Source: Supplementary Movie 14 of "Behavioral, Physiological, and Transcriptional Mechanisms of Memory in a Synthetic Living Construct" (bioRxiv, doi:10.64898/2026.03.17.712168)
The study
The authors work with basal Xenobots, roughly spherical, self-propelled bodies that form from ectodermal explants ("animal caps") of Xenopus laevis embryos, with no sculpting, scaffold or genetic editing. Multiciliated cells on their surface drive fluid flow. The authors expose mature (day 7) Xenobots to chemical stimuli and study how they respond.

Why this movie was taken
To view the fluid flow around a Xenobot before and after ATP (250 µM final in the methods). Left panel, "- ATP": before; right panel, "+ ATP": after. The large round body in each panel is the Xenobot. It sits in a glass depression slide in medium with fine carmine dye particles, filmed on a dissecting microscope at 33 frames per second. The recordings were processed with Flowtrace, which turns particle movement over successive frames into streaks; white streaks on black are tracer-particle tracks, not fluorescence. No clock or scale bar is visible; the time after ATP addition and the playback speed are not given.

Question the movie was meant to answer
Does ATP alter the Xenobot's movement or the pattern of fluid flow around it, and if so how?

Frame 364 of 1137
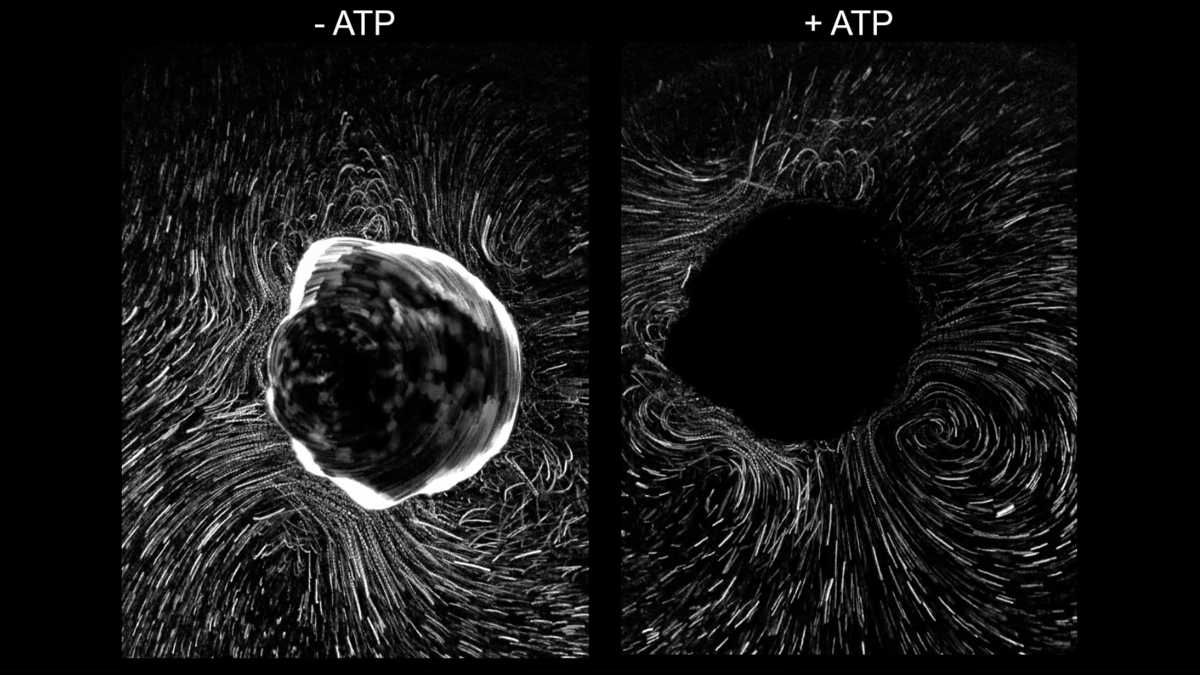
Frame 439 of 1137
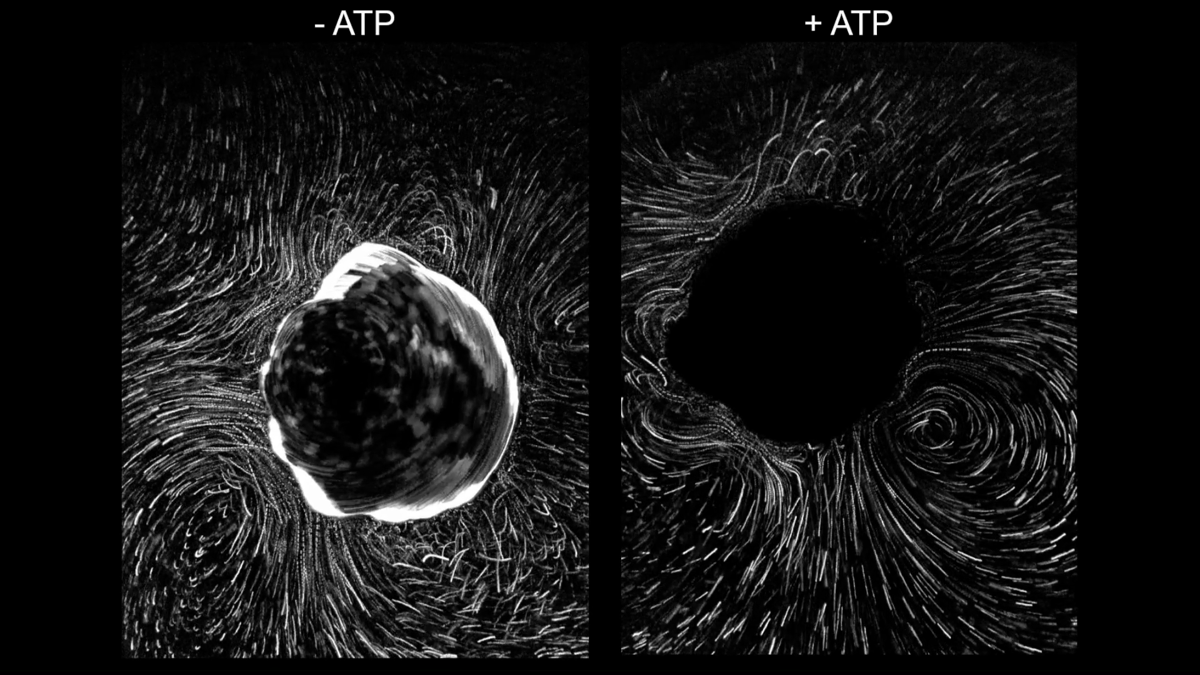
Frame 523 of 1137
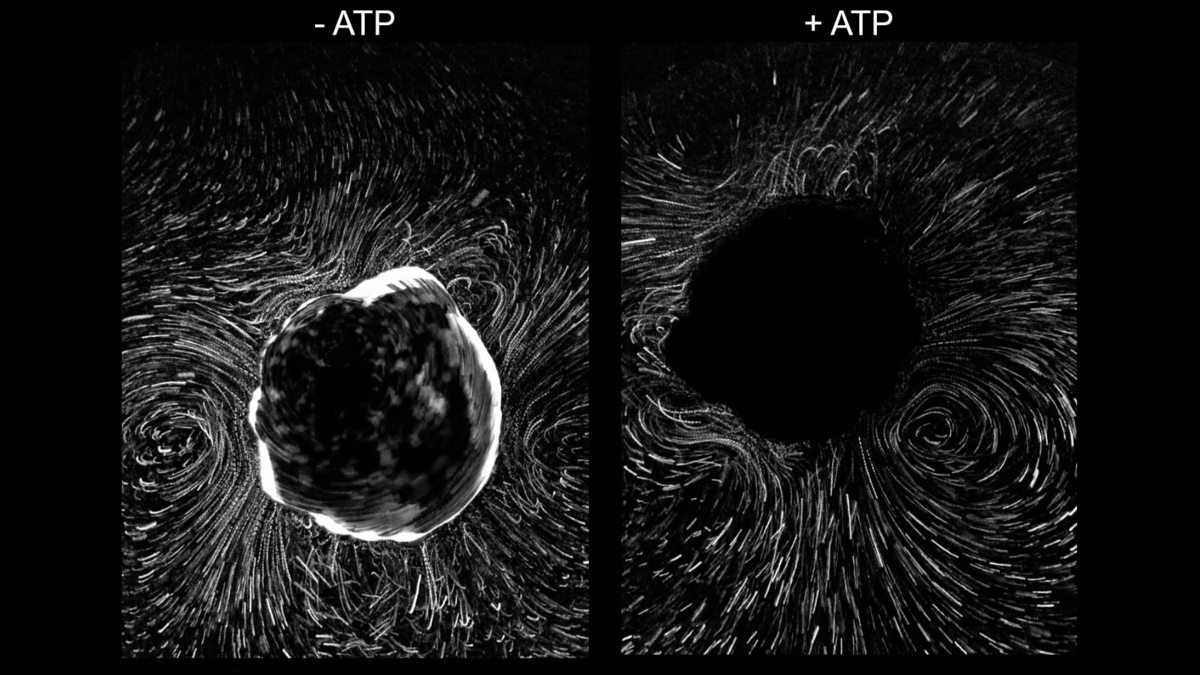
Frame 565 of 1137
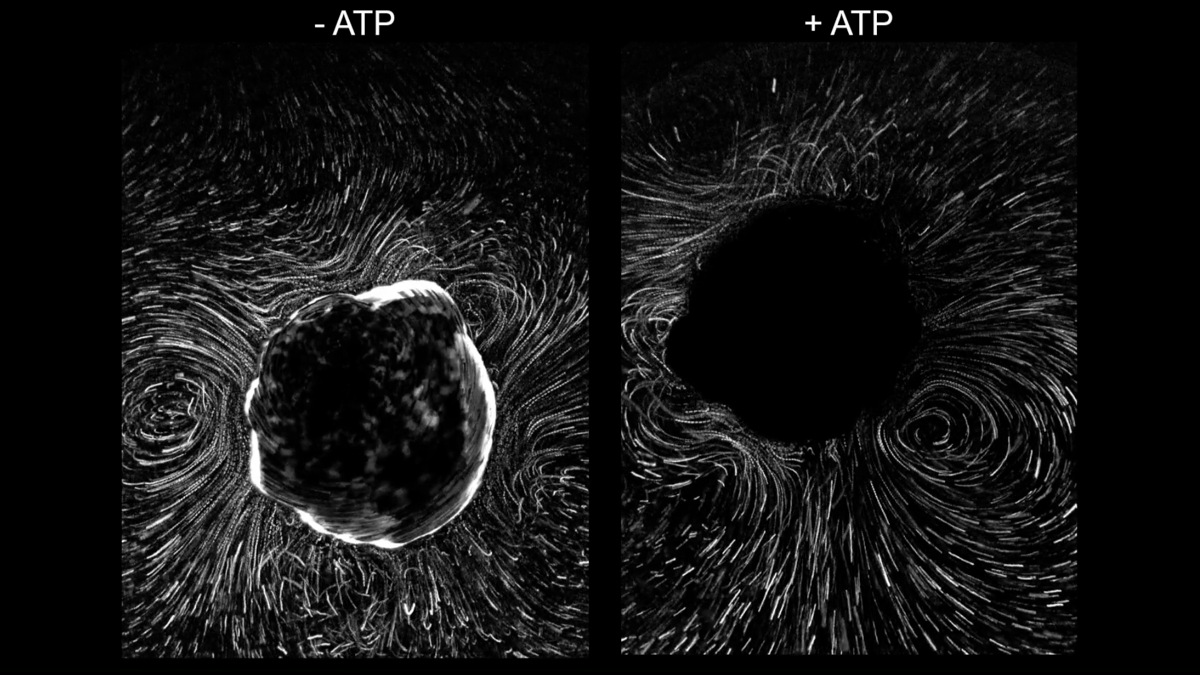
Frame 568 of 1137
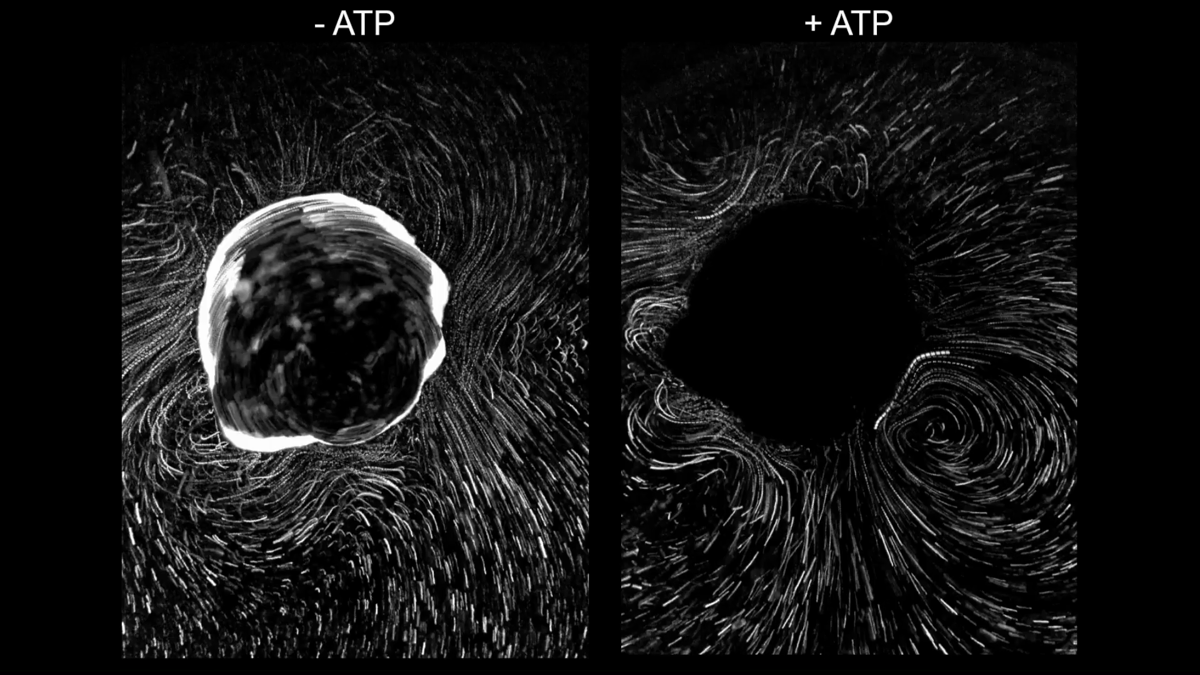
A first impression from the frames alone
The 'ATP vortex' appears to exist before ATP, at the same place on the body and with the same sense of rotation. Seen: late in the first pass before ATP, a closed eddy stands off the left flank, with fluid rising on its body side. By then the body has turned about 130 degrees clockwise from its frame 91 orientation, which is close to the orientation with ATP. Turning the eddy back by that angle puts it off the lower right of the body, within roughly 10-20 degrees of the vortex with ATP. It also lies at a similar distance, about one and a half body radii from the body centre. In both cases the fluid beside the body runs clockwise around it and the eddy circulates counterclockwise. Inference: the vortex is probably the output of one lasting ciliated field, not a structure created by ATP. Stopping would only hold it in place. It is less closed early in the turn, so turning, nearby walls or ATP may still change its strength. Angles are rough estimates from the sheets.

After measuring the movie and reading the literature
ATP-stopped Xenobot keeps its main whirlpool
In the one Xenobot that could be compared (1 of 1), the big whirlpool seen after ATP stopped the body was already there before ATP, in nearly the same place on the body and turning the same way, although the flow as a whole was weaker and partly changed.

What is missing comes first. This rests on one Xenobot. I could not register the other four ATP animals, map the cilia beside the vortex, or see a vertical slice of the flow; the authors' PIV in Movie 16 did not help.

Multiciliated cells on a Xenobot push water past the body. If the body is free it moves; if not, the same cilia act as a pump. Movie 14 shows one Xenobot turning before ATP and motionless after, with a striking vortex at its lower right. The first reader proposed that the vortex was already there.

In this animal (1 of 1) it was. The movie loops, so only the first pass counts. Outlines register with a turn that falls steadily from 35 to -136 degrees as the body rotates, correlating at 0.85-0.90 at the ends and less certainly between. In these coordinates the ATP vortex sits at 38-40 degrees and 1.4 radii. Before ATP a counterclockwise eddy sits at 45-53 degrees and 1.5-2.0 radii in the last five of nine windows, moving round the laboratory frame with the body. Subtracting an approximate Stokes flow for the body's motion leaves it there and reveals it in seven of nine. A wall eddy or a wake of rotation would not do this easily.

The wider flow partly agrees. Flow-only alignment falls within 7-13 degrees of the outline match in nine of nine windows, always on the same side. Correlation height is weak evidence: at the outline angle it is 0.69-0.78, while an untreated Xenobot, freely rotated, reaches 0.76. Angle, sense and distance carry the case.

The stronger inference, that stopping only holds the vortex still, is not supported. Flow after ATP is about 0.6 of the corrected flow before; the clockwise stream near the vortex sector is much weaker; one eddy is new and two sites are lost. Highest-thrust speed falls in five of five animals in the paper.

The paper already says that patterns stay in place on unstimulated Xenobots, as I found in Movie 7 (0.92-0.97). For ATP it reports 'complete collapse' and relocated thrusts, showing panels not registered to the body. For this animal, weakening with partial change describes Movie 14 better; Movie 16 shows a larger fall.

Cause is untested. Residual pumping around a still body could mean a brake, but one plane cannot give the force balance, and the authors moved the arena to exclude sticking. That one ciliary drive can swim or pump is known (PMC12854670); the new part is one registered before-and-after case.

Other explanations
(1) ATP makes a new vortex that lands there by chance. For: a new clockwise eddy at 117 deg does appear, and another Xenobot's flow fits as well as 0.76 when freely rotated. Against: angle, sense and distance agree at an orientation fixed independently by the outline. 0.1.
(2) Wall or floor recirculation. For: tight frame; walls ignored in the correction; eddy distance changes from 2.0 to 1.5 radii. Against: the eddy keeps a body angle of 45-53 deg over about 70 deg of turning. 0.06.
(3) Flow made by body rotation. Against: body static with ATP (mean interior intensity 0.09); pre-ATP eddy survives Stokes subtraction in 7 of 9 windows. 0.04.
(4) Loss or reorganisation of ciliary coordination, as the paper says. For: highest-thrust speed falls in 5 of 5 animals in Fig 3H; Movie 16 ring-mean speed falls from 1.82 to 0.63 x10^-5 m/s as I decoded it; local stream and small eddies change here. Against, 1 of 1 animal: much of the pattern remains, gain about 0.6. Partial weakening is compatible with my reading; total collapse is not what Movie 14 shows.
(5) The body is anchored while cilia keep pumping. For: with ATP, residual one-sided swirl (-0.49 px per kept frame, nearest ring) and mean flow vector about 1.0 around a still body. Against: comparison with before depends on the correction (raw late value -0.23, corrected -0.86); one slice cannot give force or torque; the authors moved the arena to show stopped Xenobots were not stuck, though not in this flow chamber. 0.2.

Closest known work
Nearest opened: PMC12854670 (passages), sessile versus motile ciliates modelled with the same ciliary drive, the tether supplying the balancing force. Same: one drive can swim or pump. Differs: single-cell feeding model; no drug, no registration of one body before and after. It lists Emlet 1990 and Andersen and Kiorboe 2020 on tethering (seen only as references). What is left as new: one body-registered before/after ATP comparison in one Xenobot.
Not opened, from search listings only: PMC5070036 (Volvox swirl model using colonies held on a micropipette); PMC7017328 (Stentor flows during regeneration); PMC12516192 (extracellular ATP contracts Xenopus embryo epithelium via P2Y2); PMC12015265 (basal Xenobot transcriptomes). The six searches returned no Xenobot flow map registered to the body before and after ATP; the search sees only titles and abstracts.

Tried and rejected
Against my reading: Movie 16 speed-only profile aligned best at 228 deg (0.58), only 0.42 near the predicted 35 deg, mirror 0.52, with hand-placed body circles (the first decode, a check, was wrong). Cross-animal null: Movie 7 against the ATP flow 0.66-0.76 and against early pre-ATP flow 0.60-0.69, Movie 13 against the ATP flow 0.31-0.45, so correlation height alone is weak evidence. Eddy not closed in 4 of 9 raw and 2 of 9 corrected windows; one eddy only with ATP, two sites only before. Mirror outline fits as well mid-pass. Systematic 7-13 deg offset unexplained.
Also rejected: threshold segmentation, replaced by a radial edge path; rigid-frame eddy positions, as biased. Movies 3, 8 and 12, already on disk, were only glanced at.

